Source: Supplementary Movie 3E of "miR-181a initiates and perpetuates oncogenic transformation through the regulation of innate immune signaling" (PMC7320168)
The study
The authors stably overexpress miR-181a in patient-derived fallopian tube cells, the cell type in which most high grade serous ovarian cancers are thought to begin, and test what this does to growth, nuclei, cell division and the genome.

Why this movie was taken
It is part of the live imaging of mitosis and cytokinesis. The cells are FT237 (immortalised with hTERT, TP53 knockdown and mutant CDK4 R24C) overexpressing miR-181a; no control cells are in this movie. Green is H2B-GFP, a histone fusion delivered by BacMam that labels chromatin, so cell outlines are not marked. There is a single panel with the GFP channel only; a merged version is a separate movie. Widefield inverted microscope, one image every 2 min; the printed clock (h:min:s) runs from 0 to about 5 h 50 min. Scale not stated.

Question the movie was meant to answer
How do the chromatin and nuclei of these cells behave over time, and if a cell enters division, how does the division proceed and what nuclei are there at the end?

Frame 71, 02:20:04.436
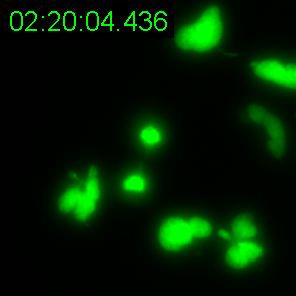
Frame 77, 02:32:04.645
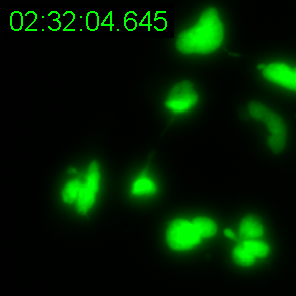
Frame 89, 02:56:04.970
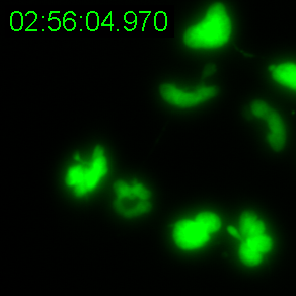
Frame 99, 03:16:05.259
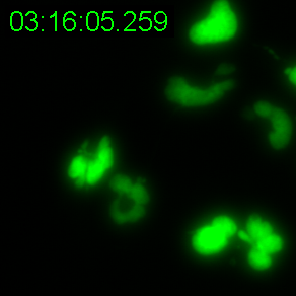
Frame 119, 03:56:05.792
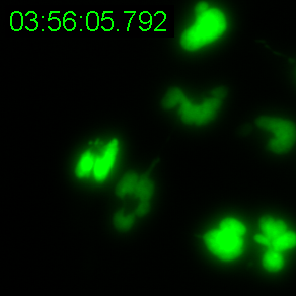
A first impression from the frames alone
A nearly finished cytokinesis reverses along a chromatin strand more than an hour after furrowing, and the sister nuclei end up clustered. Seen: two chromatin sets part at 2:12-2:14, stay linked by an aligned H2B thread, travel apart, stop, then converge and remain side by side to 5:50. The companion phase-contrast view, as recorded in the notes, shows a thin canal until about 3:28, a widening neck by 3:42 and no border from about 4:22. Known: unresolved chromatin bridges can delay abscission and can end in furrow regression. Inference: the strand prevented abscission and the canal later failed. The movie catches the whole route, with late reversal after the daughters had crawled apart and rebuilt nuclei. This is one cell without a control, so neither the strand nor miR-181a is shown to be the cause.

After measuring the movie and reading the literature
Dividing cell rejoins along a DNA thread
In one fallopian tube cell, division goes almost to the end, the two halves stay tied by a thin DNA thread inside a narrow canal, and over an hour later they come back together into what looks like a single cell with clustered, lobed nuclei.

What cannot be settled comes first. There is no membrane or midbody marker, no severed bridge and no control H2B movie, so neither true cytoplasmic merging nor its cause is tested. Everything below concerns one cell.

That cell holds condensed chromosomes for over an hour and a half and enters anaphase at 2:14-2:16. The companion phase movie shows the furrow closing within minutes and the daughters crawling apart on one thin canal. The nuclei reach about 125 pixels apart at 3:20-3:26, then approach to 77 by 4:20 and 48 by 4:50, and by eye remain clustered to the end. The first reader's observation is correct.

The thread is about one grey level above background at full stretch. A straight-line profile lost it. Tracing the phase-dark canal and reading the separate green movie found signal along its whole traced length in every window to 3:36; the trace failed at 3:40, when the neck was broad. Two retraction fibres of the same cell and empty background gave almost nothing. A surviving chromatin bridge is the best reading.

The reversal has two steps. The canal thickens at 3:32-3:36 as the upper lamella meets the lower cell, yet a pale cleft stays strong until about 4:14 and fades by 4:32. Afterwards the borders to both neighbours measure 111-158 grey levels, whereas between the sisters the value is 13-23. That favours a single outline, but the value is not zero and creeps up late, so an overlapped or later-fused pair is not excluded.

That the thread prevented abscission is inference. Of three H2B threads in the movies opened, only this one is followed by rejoining. The top-right pair of nuclei here is linked for at least 2.6 hours before the thread detaches and they stay apart, and the 3A/3B bridge ends in two cells. The daughters in 3C/3D, with lagging chromatin, also stay separate.

The authors already show this cell as their failed-cytokinesis example in Fig. 3f and count the class. They score bridges separately and the passages read do not mention the thread or delay. The nearest paper, on mammary epithelial cells with H2B-GFP, reports bridge-associated furrow regression at about half an hour or 4.6-12 hours after anaphase, with other bridged cells dividing. Reviews list this outcome as standard, and sister re-fusion has been described too. This is a clear example of a known event, showing that two of the paper's defect classes can occur in one division.

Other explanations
1) Abscission completed or nearly so, then sisters touch and re-fuse (about 12%). For: upper lamella spreads along the canal; cleft lasts about 40 min then vanishes. Against: canal and thread continuous up to contact.
2) Two spread daughters overlap with an invisible border (about 10%). For: widefield phase, no membrane label, residual ridge 13-23 rising slightly late. Against: shared outer outline, intermixed lobes, both neighbour borders at 111-158 in the same frames.
3) Thread is free GFP in a cytoplasm-filled canal rather than chromatin (under 10%). Against: stubs taper from the nuclei; retraction fibres are almost dark. A canal may hold more cytosol than a fibre, and there is no DNA stain.
4) Regression for another reason, bridge a passenger (about 45%, compatible with the best reading). For: only 1 of 3 threads is followed by rejoining; this mitosis was already abnormally long; TP53-knockdown line. Against: the thread occupies the canal throughout and published bridges cause this.
5) Drift, splice or focus: rejected.

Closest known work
PMC3343085 (opened), nearest: human mammary epithelial cells with H2B-GFP; unbroken chromatin bridges in the canal followed by furrow regression, binucleation at 34 min after anaphase, or 4.6-12 h in 3 of 14 bleomycin-treated hTERT cells, others dividing or staying linked. Same: chromatin in canal, late regression, mixed fates. Differs: cell type, source of bridges, and an intermediate delay here (about 80-130 min). What is left as new: only one example in a fallopian tube cell, plus the cleft seen for about 40 min before merging.
PMC4891019 (opened): asbestos; 4-16 h regression, and sisters that approach and fuse after the bridge seemed resolved.
PMC8699595 (opened): review, bridges lead to delay, breakage or furrow regression.
PMC4718638 (opened): bridges rarely break; cites regression.
PMC12217976 (opened): BLM loss, abandoned cytokinesis, binucleation.
PMC5192180 (abstract only): checkpoint failure and binucleate outcome.

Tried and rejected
Straight-line strand profile lost the thread at 3:26-3:32; canal tracing recovered it. Canal tracing failed at frame 111. Automatic nuclear tracking failed after about 4:56. Test of whether any thin process looks green: fibres and background did not. Test of whether phase would show a border late: neighbour borders 111-158, sisters 13-23 but not zero. Searched 3A/3B and 3C/3D for the same outcome: none. Repeated or spliced frames: none.

